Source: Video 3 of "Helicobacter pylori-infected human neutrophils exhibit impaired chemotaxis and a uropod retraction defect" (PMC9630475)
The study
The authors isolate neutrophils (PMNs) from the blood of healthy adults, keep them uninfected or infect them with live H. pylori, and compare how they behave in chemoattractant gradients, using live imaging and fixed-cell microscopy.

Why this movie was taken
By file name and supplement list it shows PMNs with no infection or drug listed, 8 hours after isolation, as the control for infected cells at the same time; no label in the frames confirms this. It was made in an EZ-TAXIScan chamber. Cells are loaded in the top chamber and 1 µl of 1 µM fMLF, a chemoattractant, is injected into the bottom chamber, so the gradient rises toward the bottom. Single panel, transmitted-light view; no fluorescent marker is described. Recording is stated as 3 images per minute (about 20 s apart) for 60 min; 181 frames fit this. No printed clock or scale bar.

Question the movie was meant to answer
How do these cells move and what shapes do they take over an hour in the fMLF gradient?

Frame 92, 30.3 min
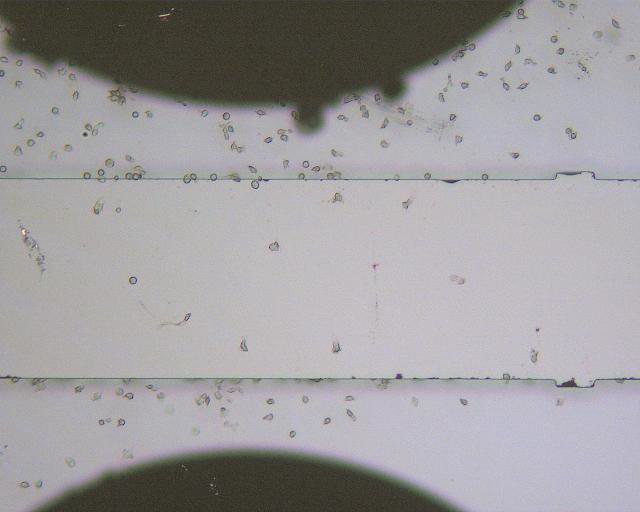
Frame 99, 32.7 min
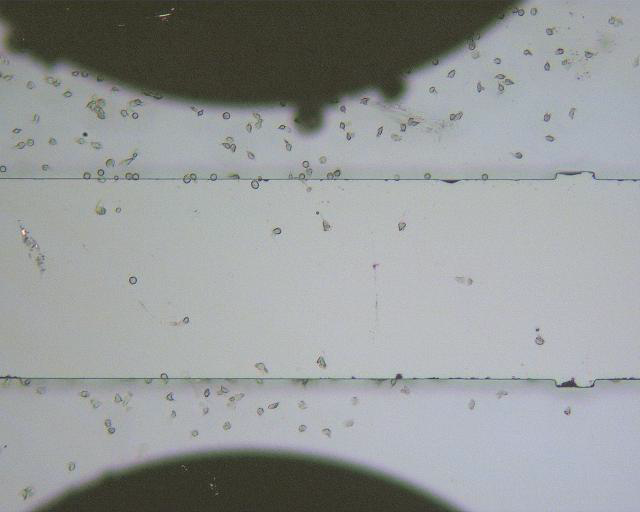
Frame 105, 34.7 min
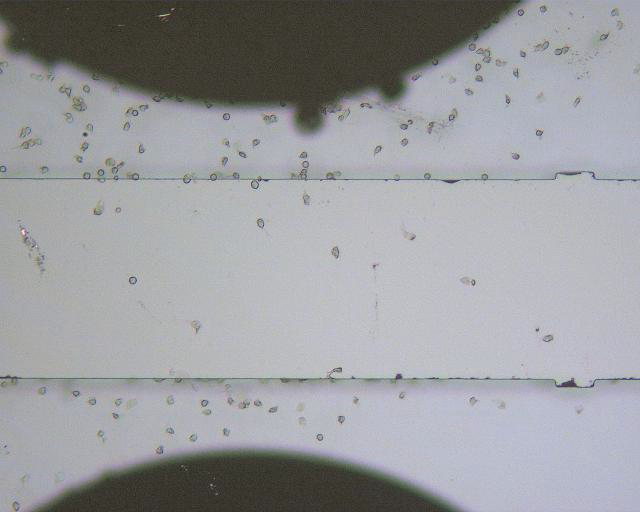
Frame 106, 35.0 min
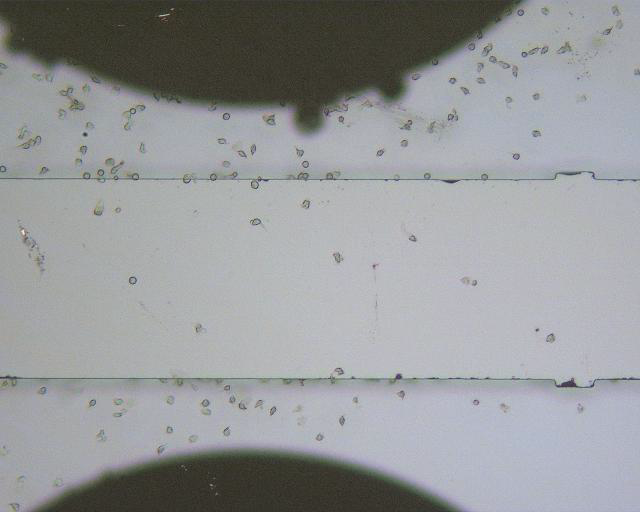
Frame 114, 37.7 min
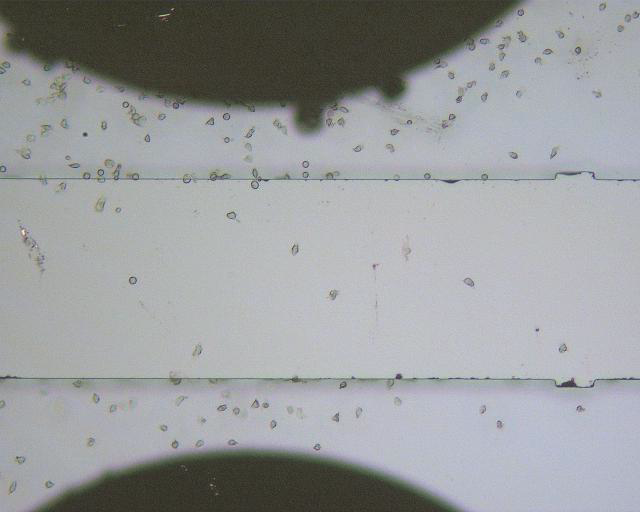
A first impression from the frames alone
Two long-lived round-cell pairs each lose a member within about a minute, while motile neutrophils crowd them. Frames: both pairs are crisp and unchanged from the early minutes to 32.7 min. By 34.0 min each appears to hold only one crisp cell. Elongated or pale spread neutrophils lie against one pair at 30.3-32.7 min and against the other by 34 min. Inference: the missing cells could have become motile late, been dislodged, lysed, been hidden by a spread neighbour, or been taken up. Late activation would mean that roundness is a reversible waiting state. Clearance of a dying cell by a neutrophil would be more unusual. Near-coincidence at two separated sites is striking but could be chance.

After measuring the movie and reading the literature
Two resting round cells suddenly fade in place
In one control neutrophil movie, two round cells that had sat still for half an hour lost their sharp outlines within 20 seconds of each other and left pale remnants; bursting in place is the likeliest reason, but no dye was used to test it.

Untested first: no membrane or death dye was used, so rupture is inferred from outline contrast.

The first reader saw two pairs of motionless round cells each lose a member near 33 min. Both losses are real (2 of 2 pairs). The right cell of the right pair goes between frames 99 and 100, the left cell of the left pair between 100 and 101. Ring darkness gave no warning. One partner is unchanged, the other pales slightly but stays; the chip and fixed marks do not move.

Crowding holds for 1 of 2 pairs. Neutrophils lay over the left pair and a dark dot beside it vanished during contact. None touched the right pair from frame 91 to 114.

At the right pair, a pale remnant stays and fades over about two minutes, and no relocated ring is seen. Bursting or leaking in place is the best reading, at about 70%. The comparison with pushed rings is mixed: one of three clears in a single frame, one declines gradually although only pushed, and one is masked by neighbours. The remnant and the missing relocated ring therefore carry the argument, and floating out of focus is not excluded.

The left cell is less certain, at about 50%. It drops in one step and does not keep fading. A compact body appears 13-14 px away as it goes. This may be the end of a stretched neutrophil already reaching there one frame earlier, but late activation remains possible. Engulfment is unlikely because the cell was intact after contact ended.

Of 10 other Video 3 losses viewed, 5 were pushed, 1 became motile, 3 were still present and 1 was unclear; none clearly faded. In five other movies, 42 of 44 listed losses were viewed and none clearly faded, but many were not resting cells and the detector missed both known events, so this is weak evidence of absence. The 20 s coincidence has no identified trigger and was noticed after the fact.

The paper does not mention this: the death-related search found nothing, and the EZ-TAXIScan figures opened (1, 2, 5, 10) show migrating cells only. Nearest known results are ghost formation by red cells and lysis of uncleared ageing neutrophils. Red cells were lysed during preparation, so a survivor is possible; size and colour cannot decide. This concerns two cells in one control movie, most likely ordinary cell death, and should score low.

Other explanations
(1) Uptake by a neutrophil: x193 about 3% (0 contacts in frames 91-114); x129 about 10% (contact before, cell intact at frames 99-100, remnant after). (2) Late activation and crawling away: x193 about 7%. From 99 to 100 the only strong change in a 60 x 55 px window is at the pair; from 100 to 101 and later a few pixels change at the window edge near (223,150-156), where a motile cell arrives. It is about 40 px away, so I read it as another cell, but it was not tracked back. x129 about 25%: a compact body appears at about (116,170) in frame 101, 13-14 px away, as the ring goes. Object count alone fits relocation. For the alternative, a stretched neutrophil's pale end already reached there in frame 100 and the two parts look joined at 106-110. Late activation is seen in 1 other round cell (x12,y151, about frame 86). (3) Dislodgement: about 15% for each. It is the commonest loss here: of 10 other Video 3 losses viewed, 5 were pushed and stayed rings nearby (x301, x101, x96, x134, x122), 1 became motile, 3 were still present, 1 was moved or overlapped by contact and left unclassified (4 listed losses were not viewed). No relocated ring is seen by x193, but floating out of focus cannot be excluded. (4) Drift, focus or covering cell: under 5%. (5) Common trigger for the 20 s coincidence: none found; chance of falling within one frame is roughly 2% (3/180), picked after the fact, so weak.

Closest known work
Nearest opened: PMC10097772 (passages): electroporated red cells lose refractility over about 1.5 s and become ghosts. Same: abrupt single-cell contrast loss leaving a ghost. Differs: electrical trigger, jetting motion, red cells. PMC4979515 (passages): apoptotic human neutrophils left uncleared lyse (secondary necrosis). Same: expected fate of ageing neutrophils. Differs: release measurements, no single-cell movie seen in the passages read. PMC10787834 (passages): review of neutrophils clearing apoptotic neutrophils; bears on the uptake rival. PMC8720079 (passages): secondary necrosis in L929 cells. Abstract only: PMC12384366 (HeLa necrosis), PMC1716176 (neutrophil cannibalism in mouse lung). Left as new: only that two such cells in this movie go 20 s apart, which chance can explain.

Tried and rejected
Drift, defocus, repeated frames and compression ghosting (1 clean displaced ring) rejected. Size and colour test for red cells: inconclusive. Ring census in six movies: losses listed 15, 8, 5, 6, 11, 14, but most viewed are pushed, motile or still-present objects, so these are not death counts; a first run gave no output. Patch-contrast decay as a stand-alone test for leakage: rejected, because the pushed ring x96,y165 also declines gradually.

